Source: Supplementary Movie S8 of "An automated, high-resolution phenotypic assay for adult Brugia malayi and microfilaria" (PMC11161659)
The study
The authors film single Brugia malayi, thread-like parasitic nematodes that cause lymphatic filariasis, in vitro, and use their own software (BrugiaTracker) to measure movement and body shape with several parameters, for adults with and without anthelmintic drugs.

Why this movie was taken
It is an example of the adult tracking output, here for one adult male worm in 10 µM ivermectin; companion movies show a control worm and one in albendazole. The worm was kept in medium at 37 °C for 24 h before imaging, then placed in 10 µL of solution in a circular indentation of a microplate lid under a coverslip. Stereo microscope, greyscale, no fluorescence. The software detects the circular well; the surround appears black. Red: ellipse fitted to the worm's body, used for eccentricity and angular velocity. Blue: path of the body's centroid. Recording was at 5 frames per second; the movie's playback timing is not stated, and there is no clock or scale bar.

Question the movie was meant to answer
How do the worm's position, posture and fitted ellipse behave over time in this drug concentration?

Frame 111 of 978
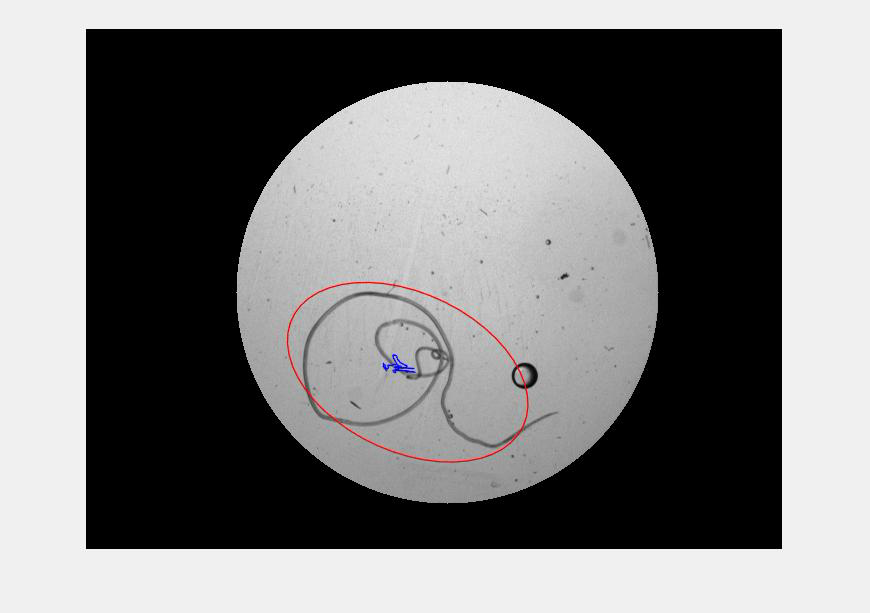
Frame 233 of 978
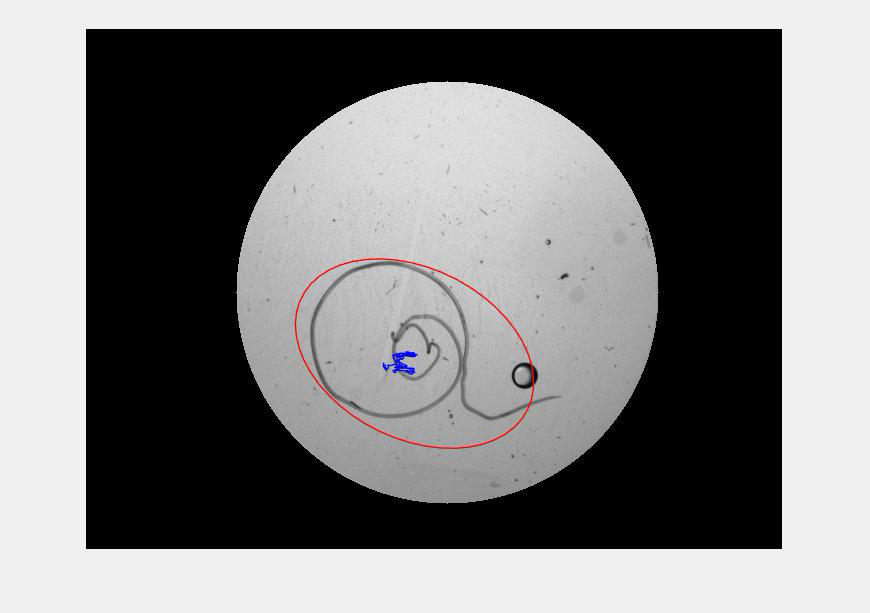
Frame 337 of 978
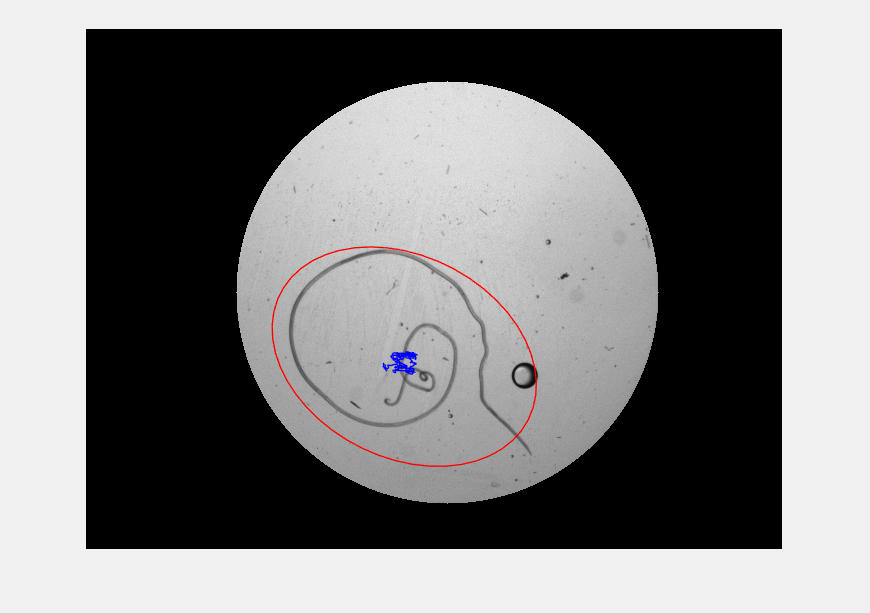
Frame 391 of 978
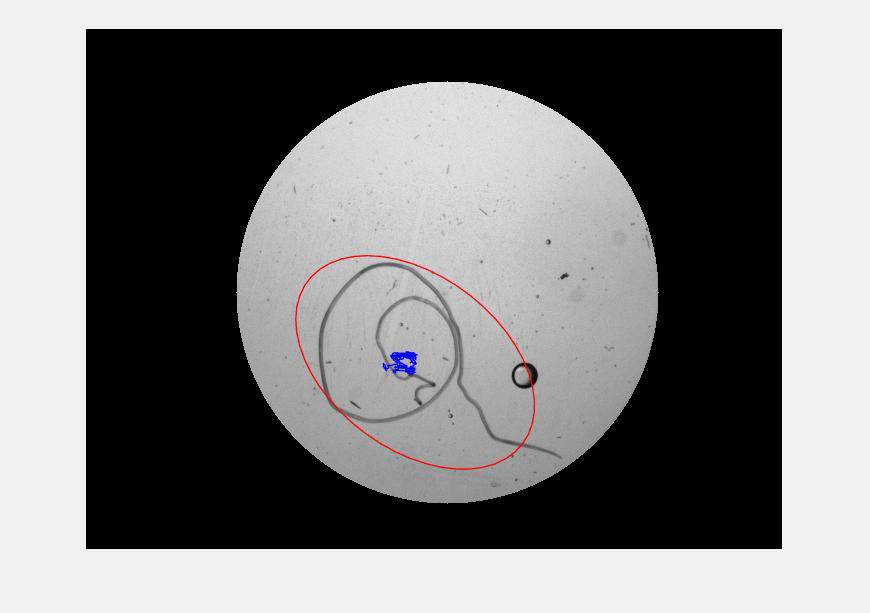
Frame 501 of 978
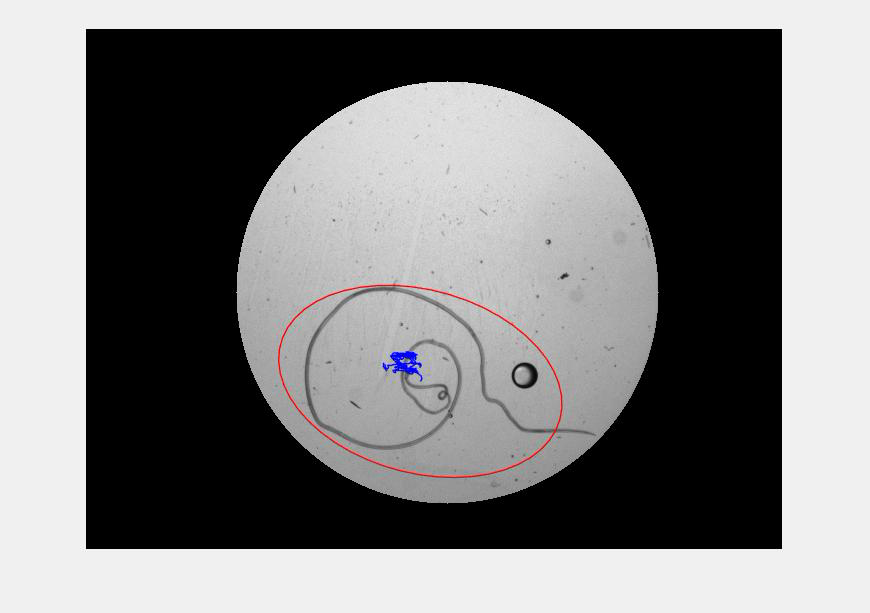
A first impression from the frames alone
A second recurrent bend stays at one body position near mid-body. The summary treats the bend near the free tip as the only long-lived one. A blunt corner also recurs on the broad loop in frames 56, 111, 279, 391, 501, 670, 825 and 837. Tracing by eye along the body from the free tip, it lies about 1.05-1.08 well diameters away each time, although the loop has changed shape and moved in the well (rough estimates, about 5-10% error). That points to a site on the body and not to a spot on the glass. It is distinct from the sharper far-loop corner, since both are present at 825. It opens in rounder postures (363, 891, 977), and around 781-809 the body near it is flat or slightly dented, so a rigid cuticle kink fits poorly. Candidates are a stretch of held muscle tone, a soft or damaged stretch that buckles first, or a preferred local flexion under ivermectin.

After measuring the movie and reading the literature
A fixed mid-body hinge in one drugged worm
In one ivermectin-treated filarial worm, a single mid-body spot repeatedly bends into a sharp corner beside a short under-curved stretch, close to where the worm's body changes from dark to pale; why it does so, and whether the drug matters, is untested.

The control that matters most is missing: the untreated and albendazole worms knot too much to be traced repeatedly (0 of 2 movies), and muscle state, stiffness and fine structure cannot be read from this film. What follows describes one worm, and its cause is untested.

The worm lies in a broad loop with one end free and the other coiled inside. The first reader saw a blunt corner recur at one place on the body. Measurement agrees. I traced the midline from the free tip in 421 of 489 decoded frames. A mid-body corner is present in 198 of them, at a median 466 px from the tip, half of cases between 460 and 468 px. Of 309 sharp bends along the loop, 124 fall at 450-490 px. Meanwhile the corner moved over roughly 80 x 90 px of the well. Body position explains 29% of curvature variance there, against at most 8% in 1000 shuffles; heading, loop landmarks and well position explain 3-13%. The corner belongs to the body.

Just beyond it, the body is under-curved in 259 of 421 frames, against 2-6 of 421 for neighbours. In frames 781-785 the site bends the other way, making the dent. A rigid set kink does not fit. Nearby, the body turns from dark to pale, by about 30%, in all five epochs and also when the corner is open or dented. A second favoured corner at 290-330 px (99 of 309) overlaps another dark segment, with thinner coverage.

I prefer a mechanical discontinuity near an anatomical boundary, at about 40%. Male Brugia have a single reproductive tract that changes along the body (PMC3101188), so an organ boundary is plausible; its identity and any stiffness change are inferred. Several results cut against a simple version. Where both could be located, in 27 frames, the density step lay about 16 px past the corner. Another density step has few corners, and corner and neighbour do not vary together. The reversed bend also argues against a simply stiff segment. Local muscle tone, a regional drug effect (the target channel is regionally expressed in males) and focal injury remain open.

One hand-guided albendazole frame shows a similar dark-to-pale profile; one control frame was unusable. No link to ivermectin is shown.

The source paper gives adults only whole-body measures, and Figs 1-3 do not show the feature. A limited search found no published description. Higher magnification of the site, and repeated tracing of treated and untreated males in spread postures, would decide it.

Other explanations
1. Locally held muscle tone or a local neuromuscular effect of ivermectin (about 25%). For: the bend comes and goes and is mostly one-sided. Against: it reverses in 781-785. No muscle readout; no traceable untreated worm.
2. Focal injury or old kink, for example from handling (about 20%). For: one sharp site with an abnormal straight neighbour. Against: no narrowing was resolved (mean width 3.6-4.2 px across the site), but resolution is too low to exclude it. A rigid set kink is disfavoured because it opens and reverses.
3. Spot on the glass or debris (<3%). The corner moved over 81 x 88 px, and well position explains less variance than body position.
4. Loop geometry (<5%). Loop-edge landmarks vary by 19-23 px and predict the site weakly (r = 0.23-0.24, slope 0.14-0.16).
5. Tracing or overlay artefact (<2%). Corner and dent are visible in raw crops; no duplicated frames.
6. An ordinary feature of male worms unrelated to drug: not excluded, and compatible with the preferred reading.

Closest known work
Nearest: PMC11161659 (opened), the source paper. Same movie and worm; whole-body measures only. Left as new: the body-position map of curvature, the fixed corner with its under-curved neighbour, and the nearby density step, in one worm.
PMC3101188 (opened, passages): male B. malayi anatomy, single tract with growing testis sections in midbody and vas deferens in the more muscular distal end. Supports regional internal change; no bending in the passages read.
PMC4095040 (opened, passages): ivermectin-target GluCl avr-14 in testis, vas deferens wall, lateral chords and, increasingly, towards the caudal end of males; it suggests an influence on body movement but gives no position-resolved posture in the passages read.
PMC4544663 (opened, passages): Brugia development and male morphology; no hinge in the passages read.
PMC4986938, PMC5391593, PMC6779273, PMC10576761 (search openings only, not opened): drug effects on filariae and spatial transcriptomics.

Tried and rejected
First tracer lost the body at self-crossings; replaced with multi-parameter tracing guided by the previous frame plus a loop-order check. Previous-frame guidance could smooth errors in time, but the corner is visible in raw crops. Automatic tracing of S6 and S7 failed in most frames. Using the elbow or the density step as origin did not tighten the site (robust SD 5.9 px each, 27 frames). A compensating fixed S-bend is not supported (r = 0.13). The literature search on nematode kinks returned mostly DNA mechanics, so absence in print rests on a limited search.

